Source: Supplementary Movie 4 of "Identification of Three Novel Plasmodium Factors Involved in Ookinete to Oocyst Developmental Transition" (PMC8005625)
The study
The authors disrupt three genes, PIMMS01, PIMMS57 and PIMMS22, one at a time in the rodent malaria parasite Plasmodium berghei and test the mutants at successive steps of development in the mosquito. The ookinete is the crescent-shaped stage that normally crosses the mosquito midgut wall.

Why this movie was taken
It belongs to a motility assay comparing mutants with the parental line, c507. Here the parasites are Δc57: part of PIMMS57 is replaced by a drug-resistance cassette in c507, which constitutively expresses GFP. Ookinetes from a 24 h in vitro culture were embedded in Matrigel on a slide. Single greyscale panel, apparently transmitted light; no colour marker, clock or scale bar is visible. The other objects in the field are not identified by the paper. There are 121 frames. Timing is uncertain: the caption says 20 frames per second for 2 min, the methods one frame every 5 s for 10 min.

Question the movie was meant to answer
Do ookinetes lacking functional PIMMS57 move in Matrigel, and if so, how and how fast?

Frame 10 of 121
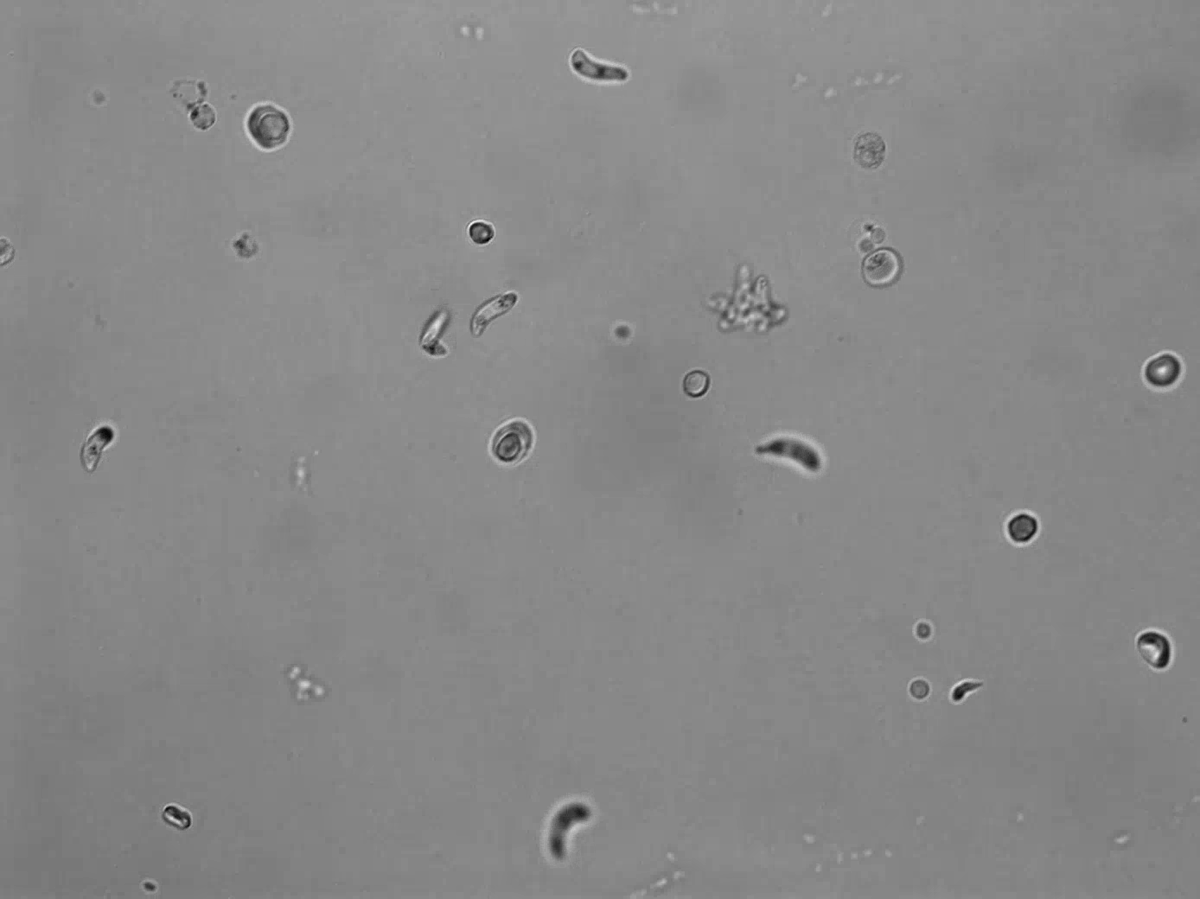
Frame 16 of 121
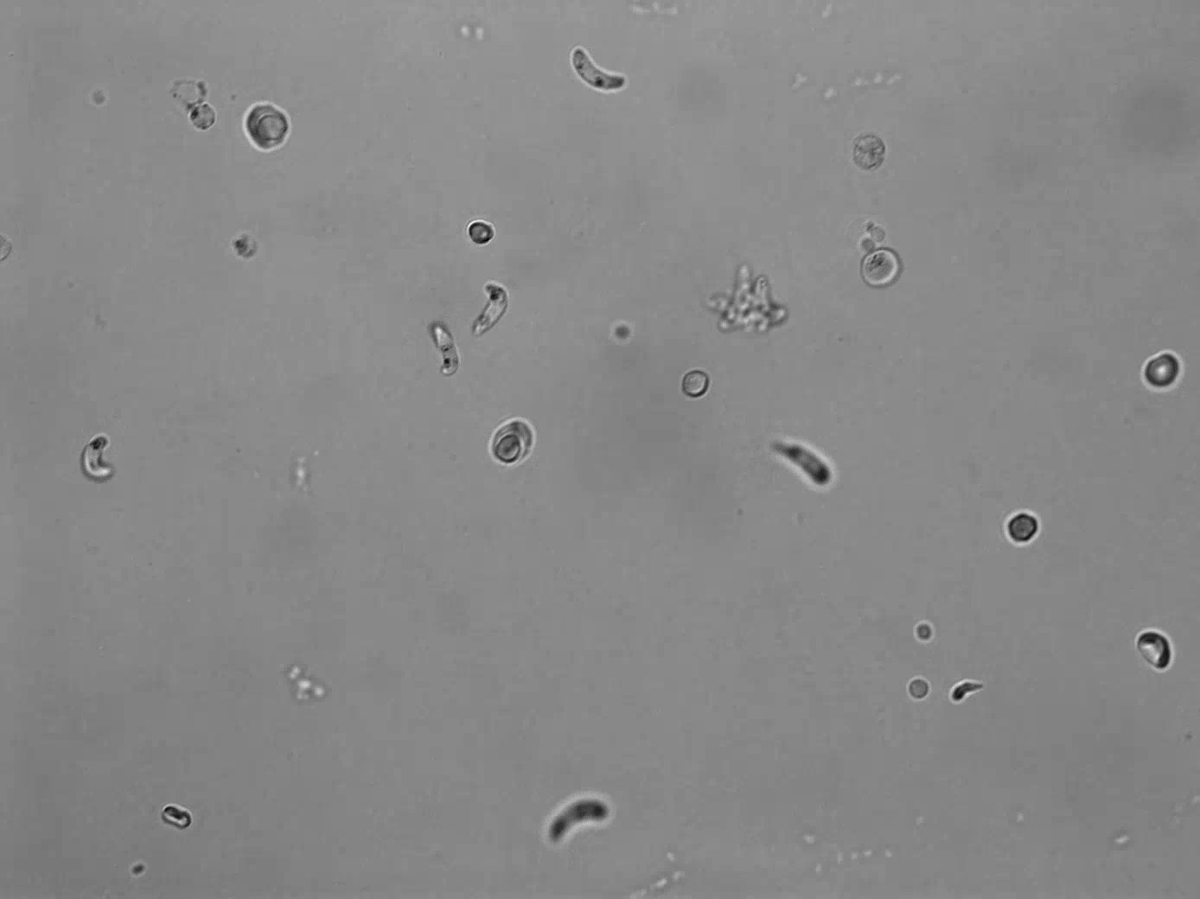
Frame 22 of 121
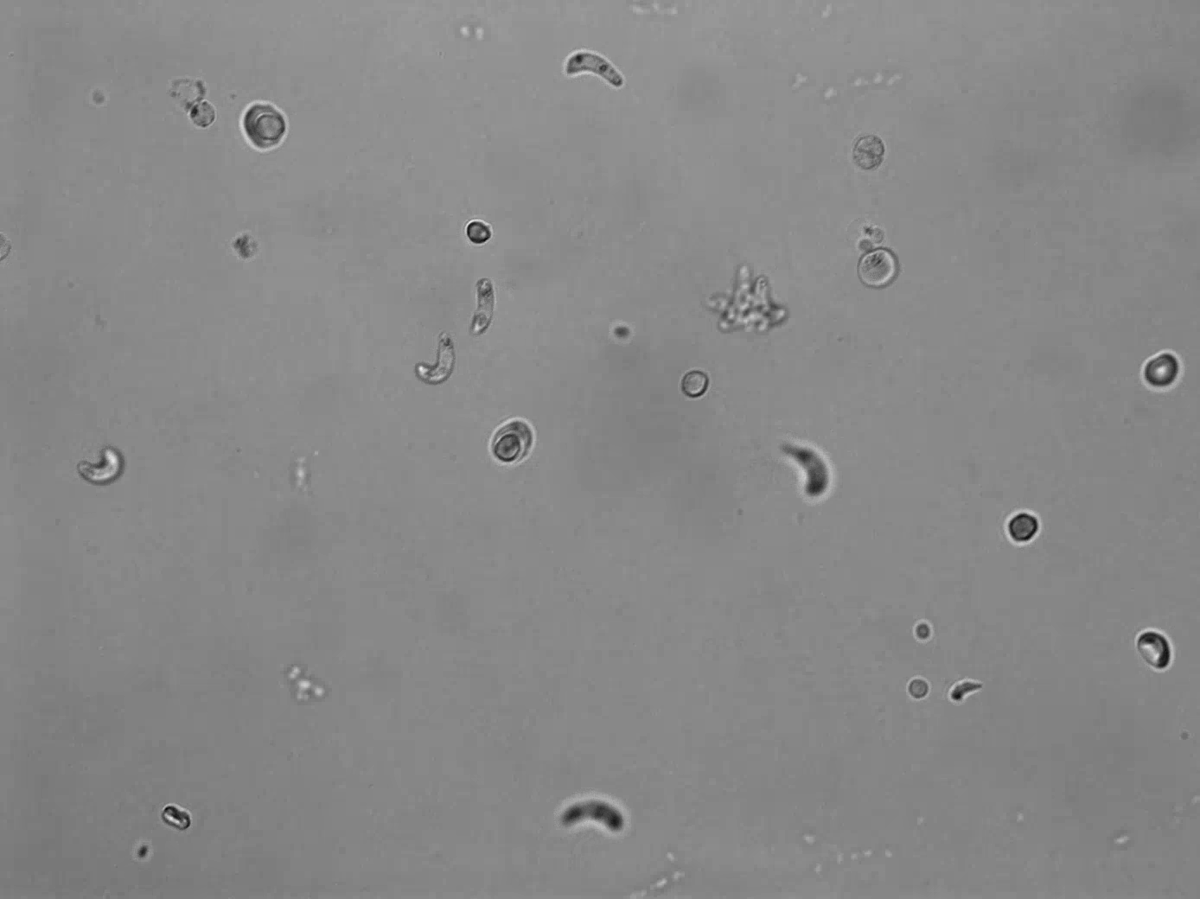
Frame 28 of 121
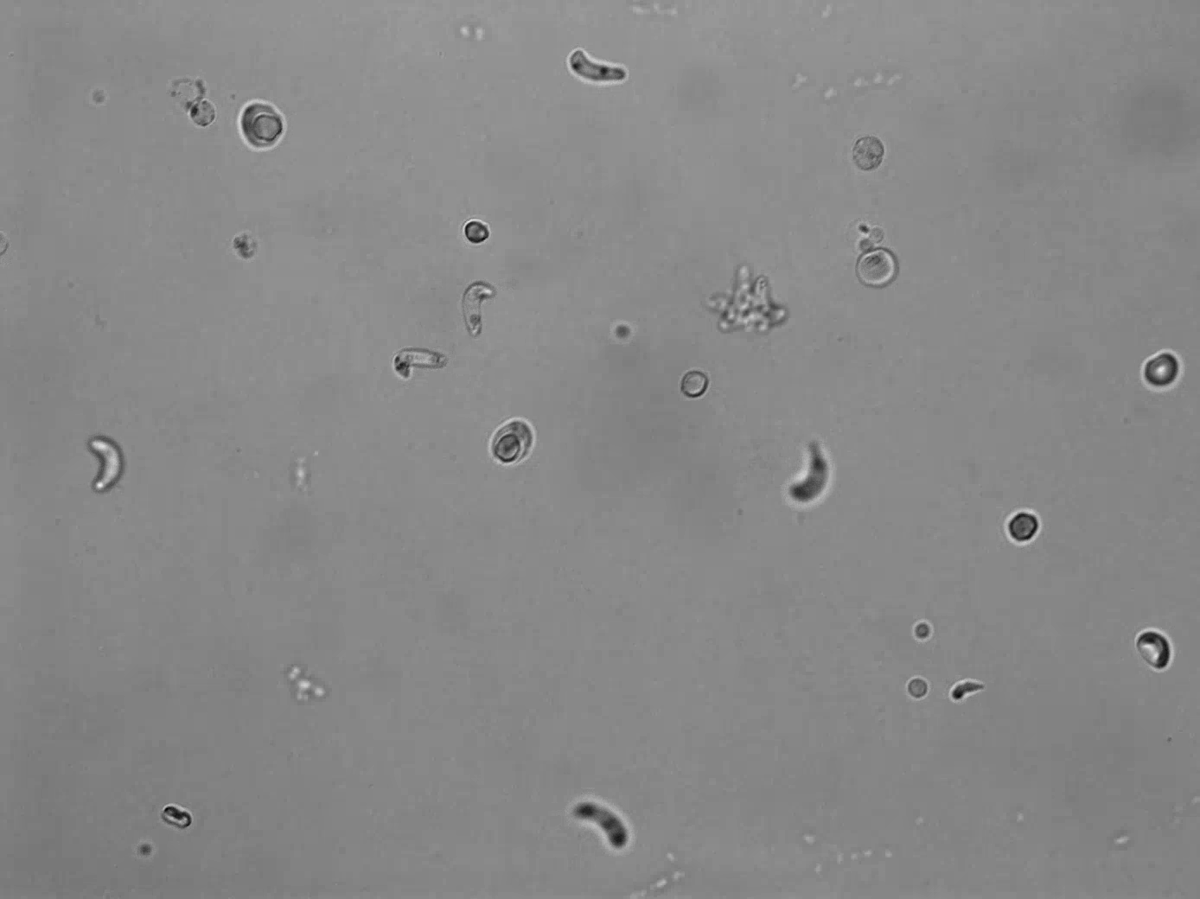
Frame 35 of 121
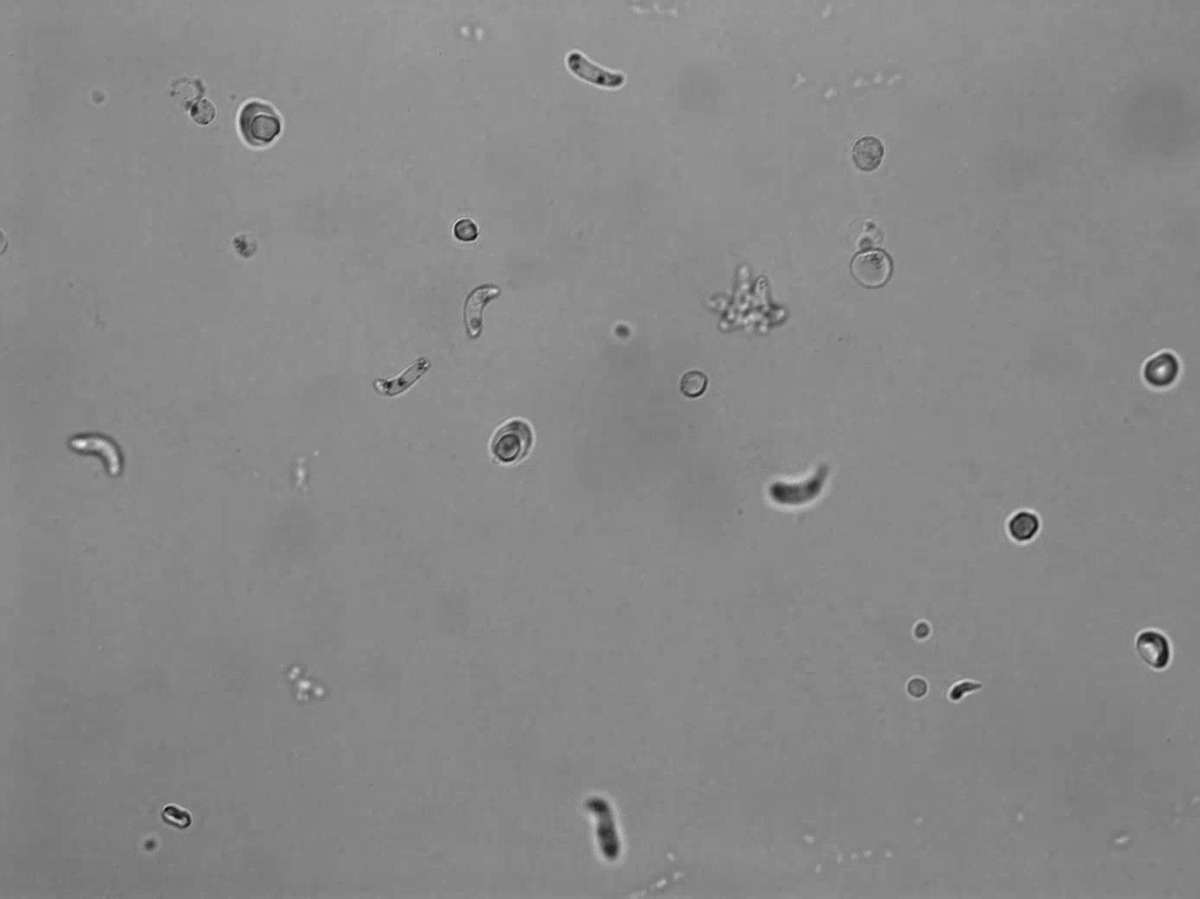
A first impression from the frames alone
One ookinete appears to switch between one-sided looping and rolling glide, and loops in both senses. Frames: from about frame 10 to 38 the blunt front heads right, then down, then left, with the body concave on the same flank throughout. From about 38 to 83 the curvature repeatedly reverses as the cell advances. From about 83 to 121 the front turns left, down, right, up and left again, close to a full loop in the opposite rotational sense, again without a clear curvature reversal. Established: ookinetes in Matrigel usually follow left-handed corkscrew paths. Inference: during the loops the body is hardly rolling relative to its path, so the same cell may alternate between sliding along its arc and corkscrewing, perhaps as adhesion sites concentrate on one flank or spread around it. Opposite apparent loop senses may mean that a half-roll presented the other face before the second loop. The notes describe the U-turn but not this alternation.

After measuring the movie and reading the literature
Opposite loops probably one tilting corkscrew
A malaria ookinete that seems to loop one way, roll, then loop the other way moves down during the first loop and up during the second (or the reverse, as the direction is not calibrated), which is what one corkscrew of unchanging handedness would show if its axis tilted, although its roll was not measured directly.

Ookinetes are banana-shaped and advance through Matrigel like a corkscrew, so in a flat movie the concave side alternates. The first reader saw one Δc57 ookinete loop one way, corkscrew, then loop the other way, and proposed alternation between sliding along its arc and rolling.

Two things could not be tested: true roll, and absolute handedness, because the movie has one uncalibrated focal plane. What follows about mechanism is inference.

The description holds for this one cell. Curvature stays on the right flank in frames 7-45, reverses near 46, 63 and 80, then stays left to the end. Heading turns about 200 degrees clockwise, swings, then turns 312-380 degrees anticlockwise.

Depth was missing from that reading. In the first loop the cell sinks modestly further into dark defocus; in the second it passes through focus to bright defocus. A helix of one hand must appear to turn in opposite senses when its axis points toward or away from the camera. So opposite senses with opposite depth drift need no change of mode.

I tested this in 19 cells of four movies. Of 20 one-sense turns of at least 100 degrees, 14 fitted the rule, 1 opposed it and 5 were flat. Without the target and poor tracks it is 8 of 9 (shift null p=0.004): 7 of 7 in Δc57 but only 1 of 2 in c507. The rule weakens with simpler depth measures (8 of 11, 7 of 11), shorter turns (10 of 14, 11 of 16) and 15-frame windows (11 to 5). One control cell opposes it by eye. Four of 15 Δc57 cells show both loop senses with opposite drift; none of 4 control cells does, though one flips curvature in-plane and then makes a one-sided loop as it leaves focus. The control comparison is therefore thin, and I make no claim about unmutated cells beyond that example.

Model fits favour one constant hand with a drifting axis (cost 112) over no roll (158) or the other hand (218), with little gain from separate roll rates (104). They are flexible, and an earlier fit chose the other hand. A stationary neighbour shows two alternating, distinct edge-on views, consistent with one-way roll; the target's own views were inconclusive.

The source paper calls the motion helical and plots 2D traces and speed. Left-handed helices in Matrigel are established for this organism (PMC4286792). What remains is a single-cell example with an unexplained change of axis: most likely known behaviour in projection, with altered roll rate not excluded.

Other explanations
1. Alternation between arc-sliding without roll and corkscrewing, with a half-roll between: about 12%. For: long one-sided curvature, irregular half-periods (20-83 px). Against: pure planar sliding has no reason to couple loop sense to depth, yet 8 of 9 clean turns outside the target do; worse no-roll fit. Roll not measured, so not excluded. 
2. Handedness switch between loops: about 4%. Against: loop sense and depth direction reverse together in the target and in 3 other Δc57 cells. For: rare exceptions such as Video_1 c. 
3. Passive turning by gel or obstacles: about 6%. Nearby objects stay in place, but gel structure is invisible. 
4. Artefact of segmentation, drift or splicing: about 2%. Shapes are plain by eye; frame differences smooth. 
5. Effect of PIMMS57 loss: about 1%. One control cell shows in-plane flips followed by a one-sided loop and the paper finds no speed difference (Fig. 5F), but no control cell showed both senses, so the control test is thin.

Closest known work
Nearest: PMC4286792 (opened), P. berghei ookinetes tracked in 3D in Matrigel: left-handed helix, chirality 80.0 ± 20.8%, defined as clockwise when moving toward the observer; some tracks erratic. Same: organism, gel, one-handed helix, and so opposite projected senses for approach and retreat. What is left: only a single-cell example of both projected senses, seen in 2D. 
PMC3402405 (opened): 84% of motile WT ookinetes glide helically in Matrigel, with 3D exploratory behaviour; IMC1h knockouts go straight. 
PMC8033522 (opened): ookinetes circular on soft, more linear on stiffer gels; nearest to a mode switch, but on planar substrates. 
PMC3906025 (opened): Toxoplasma in Matrigel makes periodic but irregular left-handed helices with pauses. 
PMC11631758 (abstract opening only): gliding modes from actin flow in Toxoplasma.

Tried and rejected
15-frame chirality windows: 11 to 5. Single-intensity depth measures: weaker, 8 of 11 and 7 of 11. Shorter turns: 10 of 14, 11 of 16, with exceptions in P2, bottom, left, Video_1 c and Video_6 d. First helix fits favoured the other hand and were poorly converged. Cross-cell null was 96 to 119. P3 dropped for unstable segmentation; Video_1 a (10 jumps) and Video_4 'bottom' (leaves frame; 8 jumps in its second turn) are unreliable. The target's edge-on views did not settle its roll direction. My first version said unmutated parasites show the same sequence; that was too wide and is withdrawn.

